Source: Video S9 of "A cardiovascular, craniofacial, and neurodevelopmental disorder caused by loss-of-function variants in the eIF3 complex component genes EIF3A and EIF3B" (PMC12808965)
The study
The authors study people with variants in EIF3A or EIF3B, which encode subunits of the eIF3 translation initiation complex, and make zebrafish CRISPR mutants of the orthologous genes eif3s10 and eif3ba to examine their development.

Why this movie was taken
It is one of three example heart videos of different homozygous eif3ba mutant embryos at 3 days post-fertilization (label: mut_8_72hpf); a wild-type sibling was filmed separately. The heart is fluorescent, probably from the myl7:EGFP heart reporter line used in the study, and is shown in false colour (dark purple low, yellow high). The PyHeart4Fish software draws a cyan box labelled Ventricle and a red box labelled Atrium, each with an area in µm²; the dashed inner boxes are not explained. Single panel. Recorded at 25 frames per second; the printed clock runs from 0.04 to 19.96 s. Scale bar 50 µm. Embryos were treated with PTU to prevent pigmentation.

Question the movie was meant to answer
What do the two heart chambers look like in this embryo, and how does each one move over time?

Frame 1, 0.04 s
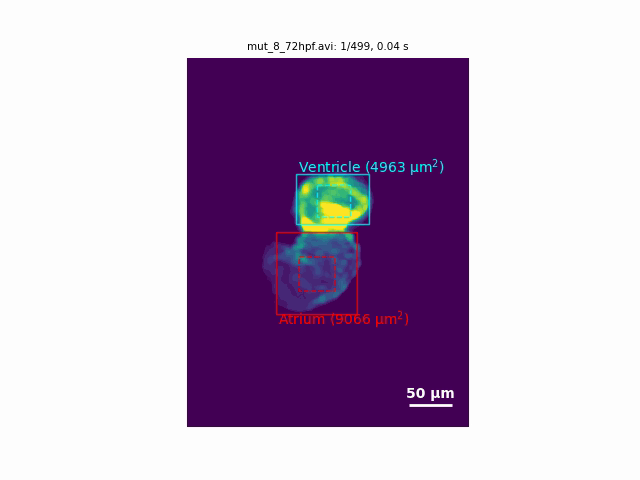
The heart of a 3-day zebrafish embryo is a two-chambered pump: blood enters the thin-walled atrium, passes the atrioventricular canal and is expelled by the thicker ventricle. Normally, pacemaker cells at the atrial inflow start each beat; excitation crosses the atrium, pauses at the canal, then sweeps the ventricle, with calcium driving sarcomere shortening in each cardiomyocyte. This embryo lacks normal eif3ba, an eIF3 subunit gene needed for translation initiation, so the movie asks how its chambers formed and whether both contract in sequence.

The myocardium, probably marked by myl7:EGFP, has formed two distinct chambers joined at a narrow junction. The ventricle is compact, with a strongly fluorescent wall around a dimmer centre that is probably its lumen, and its strongest signal lies toward the canal. That probably reflects more myocardium, or overlapping walls, in the light path. The atrium is larger and much dimmer, as expected of a thin, stretched wall, and bulges beyond its box; the printed areas appear to measure the boxes, not the chambers. The chambers lie nearly end to end, whereas looping normally brings them side by side by this age. Looping may be incomplete, but the viewing angle could mimic this. One frame cannot give the beat phase.

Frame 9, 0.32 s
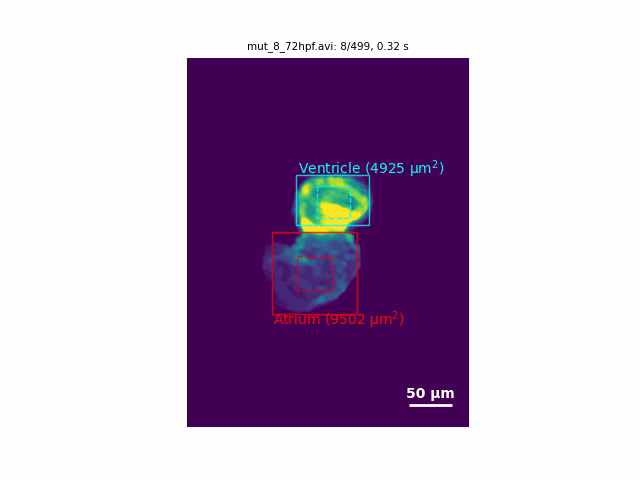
Neither chamber contracts in this 0.28 s: the ventricular wall, its dimmer centre and the atrial outline all hold their shape, and the junction between them does not shift. In healthy 3-day zebrafish, the heart usually beats about 2 to 3 times a second, so this interval would span more than half a cycle and at least one chamber should visibly shorten or refill. This heart is therefore either in an unusually long rest between beats or not beating, and it is too early to choose. A slow pacemaker, failed conduction or weak coupling of calcium to the sarcomeres could each leave the muscle relaxed like this.

The printed atrial area alternates between about 9,070 and 9,570 µm² from frame to frame, but the atrium itself does not move. The software's box edge is probably jumping along the atrium's faint, thin-walled side, so those numbers do not report a beat.

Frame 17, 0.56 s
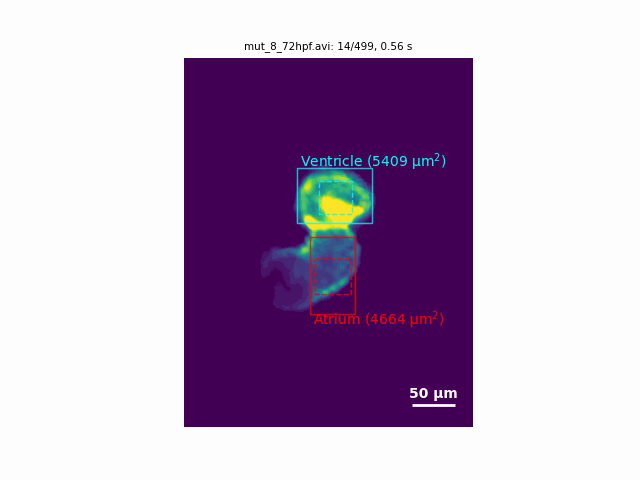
The atrium is now contracting, so this heart beats, and its earlier stillness was a long diastole of at least about 0.4 s. The atrium holds its rounded shape until about 0.40 s, starts to change by 0.44 s, then narrows quickly through 0.56 s. Its far, probably inflow, part collapses inward first, while the wall near the canal moves less. This fits excitation spreading from an inflow pacemaker, though the sequence is hard to resolve in so faint a wall. The remaining wall brightens along both margins, probably because shortening cardiomyocytes thicken and bunch together.

The ventricle meanwhile enlarges slightly, its dim centre opening and its box rising from 4,925 to 5,409 µm². Atrial blood is probably filling a relaxed ventricle, although blood itself is not visible; ventricular contraction has not begun. The atrial box falls from 9,502 to 4,664 µm², a real contraction but overstated, because the faint inflow part now lies outside it.

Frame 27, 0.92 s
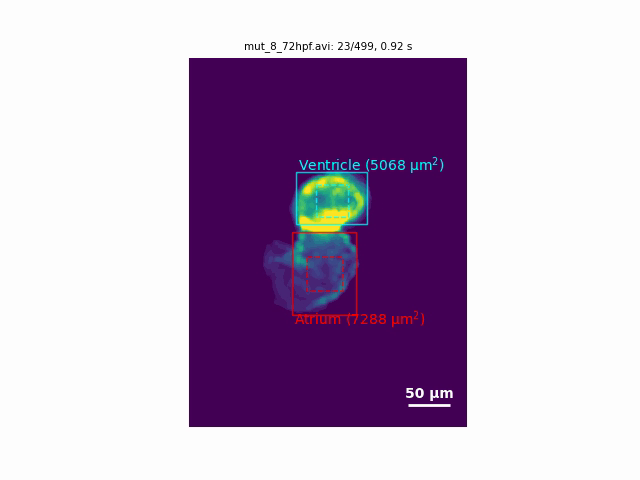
The atrium has relaxed and is refilling, and the ventricle has answered it with a weak contraction. At 0.60 s the inflow part is already springing back out while the part next to the canal is still squeezed; the chamber then fills slowly through 0.92 s, as expected when calcium leaves the cytosol, the sarcomeres let go and venous return stretches the thin wall. The bright atrial margins dim as that wall thins again. The atrial box reaches only 7,288 µm², but it still misses the faint inflow wall, so it understates the filling.

The ventricle is full and still pointed at 0.60 s. By 0.68 to 0.72 s, roughly 0.2 s after the atrium began to contract, its tip has retracted and the chamber has rounded up, and it stays round through 0.92 s. Its outline shrinks by only about 5%, to just under its resting size, and its dim centre stays open. Passive recoil should return the ventricle to its pointed resting shape, so delayed excitation across the canal followed by weak shortening is more likely, although blood slipping back could add to the fall. No second atrial contraction starts within about 0.48 s of the first, consistent with a slowed pacemaker.

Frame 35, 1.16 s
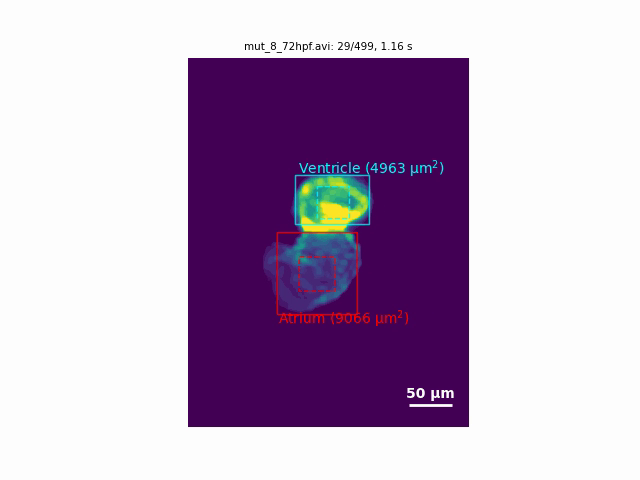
The ventricle relaxes and the heart settles back into its resting state. Between 0.92 and about 1.00 s the rounded ventricle re-extends its pointed end, its outer wall draws slightly toward the canal and the strongly fluorescent patch there spreads back into the dim centre; the chamber then holds still. The printed area ends at 4,963 µm², near its 4,925 µm² before filling. Because the round shape lasted about 0.3 s after the atrium had let go, and then reversed within a few hundredths of a second, this looks more like muscle relaxing after a weak contraction than like slow leakage of blood. Backflow through the canal could still contribute, but blood is not visible.

The atrium rounds out slightly along its flank beside the canal as venous return probably tops it up. Its box returns to 9,066 µm², but mostly by recapturing faint wall. No second atrial contraction has begun at least 0.7 s after the first, putting this interval below about 1.4 beats per second.

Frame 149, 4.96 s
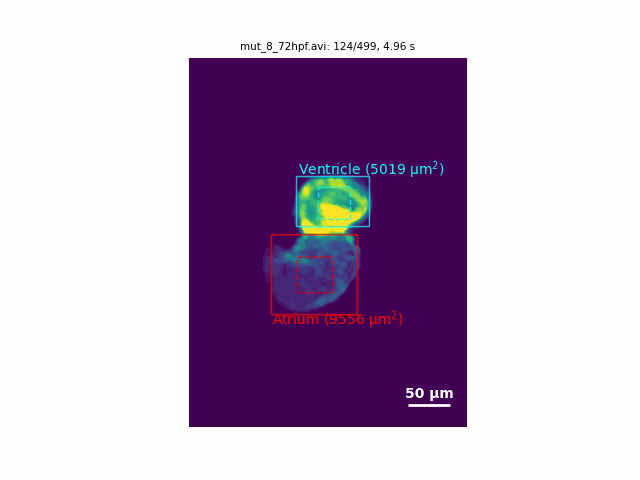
The heart repeats the same slow beat, so the long rests are its rhythm rather than a single pause. After the first beat the atrium contracts again from about 1.64, 2.80 and 3.92 s, intervals of 1.12 to 1.16 s or about 52 beats per minute, far below the roughly 200 reported for unanaesthetised zebrafish embryos near this age at 28 °C (PMC7005164). In the last of these beats the atrium is drawn in from its inflow side at 3.96 s, has re-expanded by 4.12 s, and is full and resting at 4.96 s with no new contraction yet. Slow pacemaker firing probably sets this pace, although blocked impulses would look similar.

The ventricle again responds without clear emptying. It is fullest and still pointed at 4.00 s, its box reaching 5,465 µm², then rounds up by 4.12 s and regains its pointed resting shape by about 4.56 s, when the box is back at 4,925 µm². Because this rounding follows and outlasts the atrial contraction, as in the first beat, it fits a weak, delayed ventricular contraction better than passive filling. Either way, pumping looks poor.

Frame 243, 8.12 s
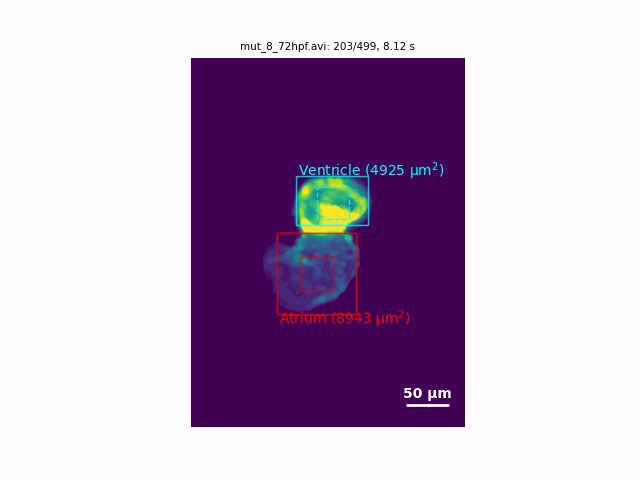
The heart keeps its slow rhythm, with atrial contractions starting near 5.00, 6.08 and 7.32 s, and this last beat shows the ventricle responding in two steps, which strengthens the case for weak active contraction. The atrium rests until about 7.24 s and is drawn in by 7.40 s. The ventricle then swells, its box reaching 5,465 µm² at 7.44 s, but keeps its pointed end, as expected of a relaxed chamber receiving blood. Only at 7.52 to 7.68 s, while the atrium is already re-expanding, is that end retracted and the chamber rounded, before it regains its resting shape by about 7.96 s.

Passive filling alone should round the ventricle during the atrial push, not after it. Excitation therefore probably crosses the canal after a delay and shortens the muscle, which makes complete block there unlikely. The dim centre stays open, so little blood is probably expelled; weak sarcomere force or poor calcium coupling could explain this.

Both chambers return to their earlier resting outlines, with no progressive dilation; the lower atrial box value reflects its faint edge.

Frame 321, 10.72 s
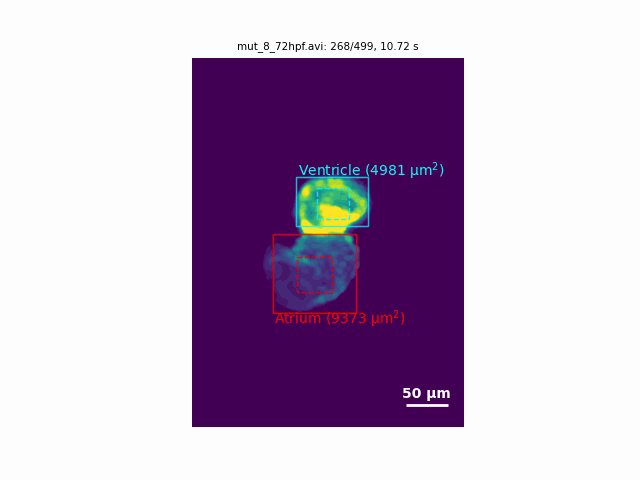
The heart keeps the same slow, ordered rhythm, with no sign of fatigue, dilation or recovery, so its weakness looks like a stable state. Another beat runs from rest at 9.56 s to rest at 10.72 s. With the earlier beats, this fits a steady cycle of about 1.16 s, or 52 per minute, suggesting a regular but slow pacemaker.

The ventricle again answers after the atrium, supporting delayed conduction across the canal. At 9.72 s the atrium is drawn in and the still-pointed ventricle is fullest, its box at 5,424 µm². By 9.84 s its tip has retracted and its centre has widened; the tip returns by about 10.28 s. The muscle thus probably shortens along one axis while the chamber bulges along another, so it changes shape more than it empties.

The atrium re-expands as the ventricle rounds up. Venous return and wall recoil could explain this, but backflow through the canal might contribute; without visible blood, that remains a guess.

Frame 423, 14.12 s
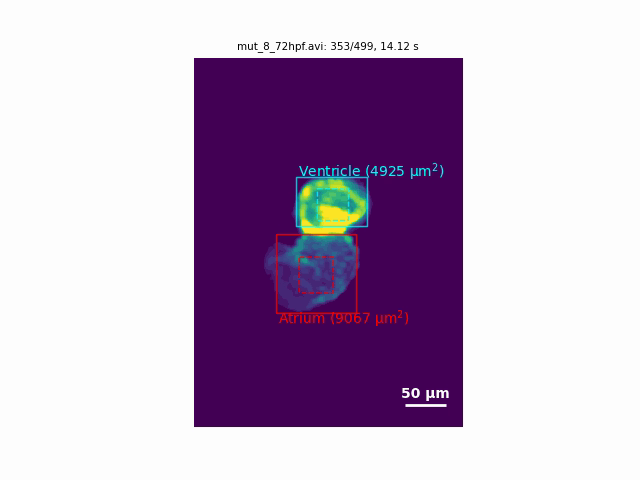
The heart repeats its slow, weak beat with no change in resting shape, and this beat shows more clearly how contraction travels through the atrium. At 13.12 s the inflow part is drawn in and its margins brighten. By 13.24 s that part has re-expanded, while the atrium nearer the canal is now at its narrowest. This supports a wave of excitation from an inflow pacemaker toward the canal. Because the inflow part is open while the canal side squeezes, some blood might slip backward, but blood is not visible.

The ventricle is still pointed at 13.12 s and rounded by 13.24 s, so its response follows within about 0.12 s. It stays round through 13.52 s and regains its point by 13.68 s, again without its dim centre closing. Conduction to the ventricle therefore looks dependable, which suggests that weak or poorly coordinated muscle shortening, more than missed beats, limits emptying.

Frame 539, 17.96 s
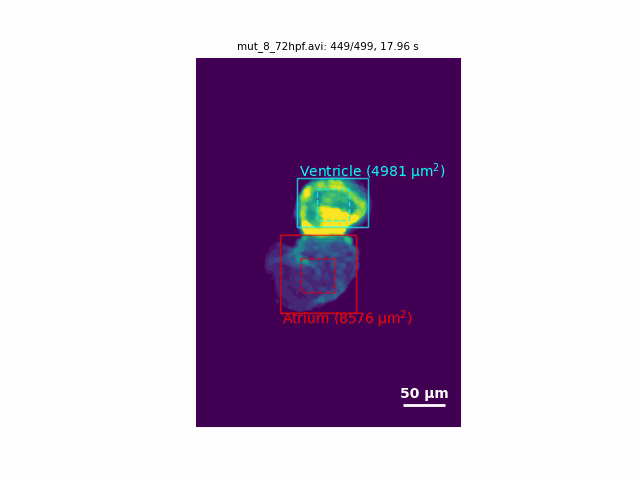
The heart still makes the same weak, ordered beat, but its pace has become less regular. After the contraction that began near 13.08 s the atrium rests longer than before and does not contract again until about 14.64 s, an interval of 1.56 s against 1.08 to 1.24 s for every earlier one. The next contractions start near 15.88 and 17.00 s, intervals of 1.24 and 1.12 s, so one late beat is followed by a return to nearly the old pace. A single blocked impulse should have doubled the interval to about 2.3 s, so late firing of the pacemaker is more likely than a dropped beat.

Once excited, the chambers respond as before. The atrium is drawn in and the ventricle is full and pointed at 17.12 s; the ventricle rounds up by 17.28 s and regains its point by 17.72 s, its dim centre never closing. The beat after the long rest, near 14.64 s, shows the same sequence, with the ventricle rounded by 14.88 s. Conduction across the canal and the weak ventricular shortening therefore look unchanged. Both chambers return to their earlier resting outlines, without dilation or recovery.

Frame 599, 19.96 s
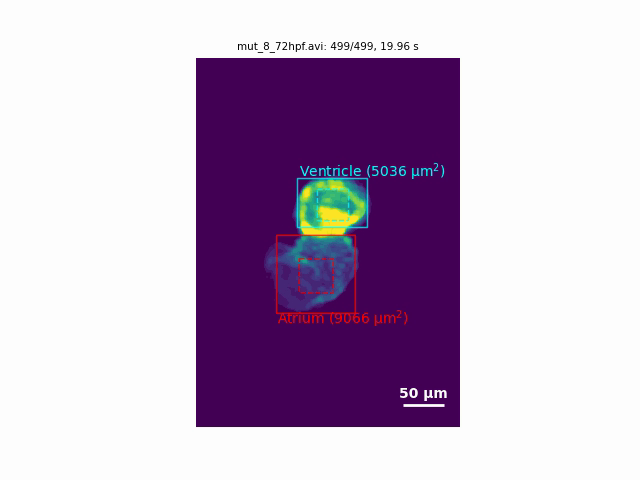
The heart makes one more ordered beat and then enters its longest rest. The atrium begins to contract near 18.24 s, 1.24 s after the previous beat, and is most drawn in at 18.32 s while the ventricle fills and stays pointed. The inflow part has reopened by about 18.40 s; the ventricle then rounds up by about 18.48 s, stays round to about 18.7 s and has regained its pointed resting shape by about 18.84 s. The atrium beside the canal fills out by about 19.0 s, as in earlier beats, so the sequence and the weak ventricular response are unchanged.

After that both chambers hold still to 19.96 s. An atrial contraction plus the ventricular response takes about 0.6 s, so a full beat could not hide here. The interval since 18.24 s is at least 1.72 s, under 35 beats per minute, longer than the 1.56 s gap that ended near 14.64 s.

Because the atrium itself stays quiet, the pause arises upstream of the canal, probably from an erratic pacemaker or from impulses failing to leave it. Both chambers end at their earlier resting outlines, without visible dilation.

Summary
The heart of this 3-day eif3ba mutant works as a slow two-chamber pump whose ventricle barely empties. The atrium starts all 16 visible beats, contracting first at its probable inflow end (0.44 to 0.56 s) and about 0.1 s later next to the canal (13.12 to 13.24 s). The relaxed, pointed ventricle swells as the atrium squeezes, then rounds up roughly 0.2 s after atrial onset, probably by weak active shortening. Its outline falls only about 5% from its filled size, to slightly below rest, and its dim centre never closes (7.40 to 7.68 s, 9.72 to 9.84 s).

The first twelve beats come every 1.08 to 1.24 s, about 52 per minute. One interval then lengthens to 1.56 s (13.08 to 14.64 s), the next three are 1.12 to 1.24 s, and after the beat at 18.24 s none follows by 19.96 s, a pause of over 1.7 s. Each atrial contraction seen is followed by a ventricular response. Neither chamber dilated or recovered.

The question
The movie answers this largely for motion and partly for form. It shows two formed chambers: a compact, strongly fluorescent ventricle and a larger, faint atrium, lying nearly end to end (0.04, 19.96 s). The atrium clearly contracts and refills, its outline losing about 12% per beat (0.40 to 0.92 s, 13.12 to 13.24 s). The ventricle follows it but mainly changes shape, from pointed to round and back (7.40 to 7.96 s, 9.72 to 10.28 s). For comparison, a wild-type 3-day heart filmed for the same study beats about 130 times a minute, and its ventricular box falls from about 14,800 to 8,700 µm² at each beat, against a range of only about 4,900 to 5,500 µm² here. Blood and calcium are not visible, and the printed areas follow boxes that lose the faint atrial edge, so ejection cannot be measured. One embryo beside one control cannot by itself assign these features to eif3ba.

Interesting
First, the atrium itself pauses after fairly regular beats. The first long interval is too short to be one dropped beat, so late pacemaker firing is more likely than block; impulse exit from the inflow may also be unstable. I am sure of the pauses and unsure of the cause; anaesthetic or temperature could contribute. Zebrafish isl1 mutants, whose hearts loop normally, also have a slow, irregular rhythm (PMC3473062), so pacemaker function can fail separately from heart shape. Longer recordings of mutants and siblings, with voltage imaging and pacemaker markers such as isl1, would test this.

Second, the ventricle rounds up without closing its centre. Reduced translation might limit sarcomere proteins, or calcium release might be weak. I am confident of the shape change, which recurs in every beat examined, and fairly confident that it is active, because it follows atrial contraction and takes the chamber slightly below its resting size. Calcium imaging and α-actinin staining would separate these explanations, and restoring eif3ba only in myocardium would show whether the defect starts there.

Third, the inflow part of the atrium reopens while the canal side squeezes, and the chambers lie almost in line. Backflow and incomplete looping are possible, but this is tentative: wild-type chambers overlap in one movie of the study and look stacked in another, so the view matters. Tracking gata1-labelled blood cells and imaging the heart in three dimensions would test both.

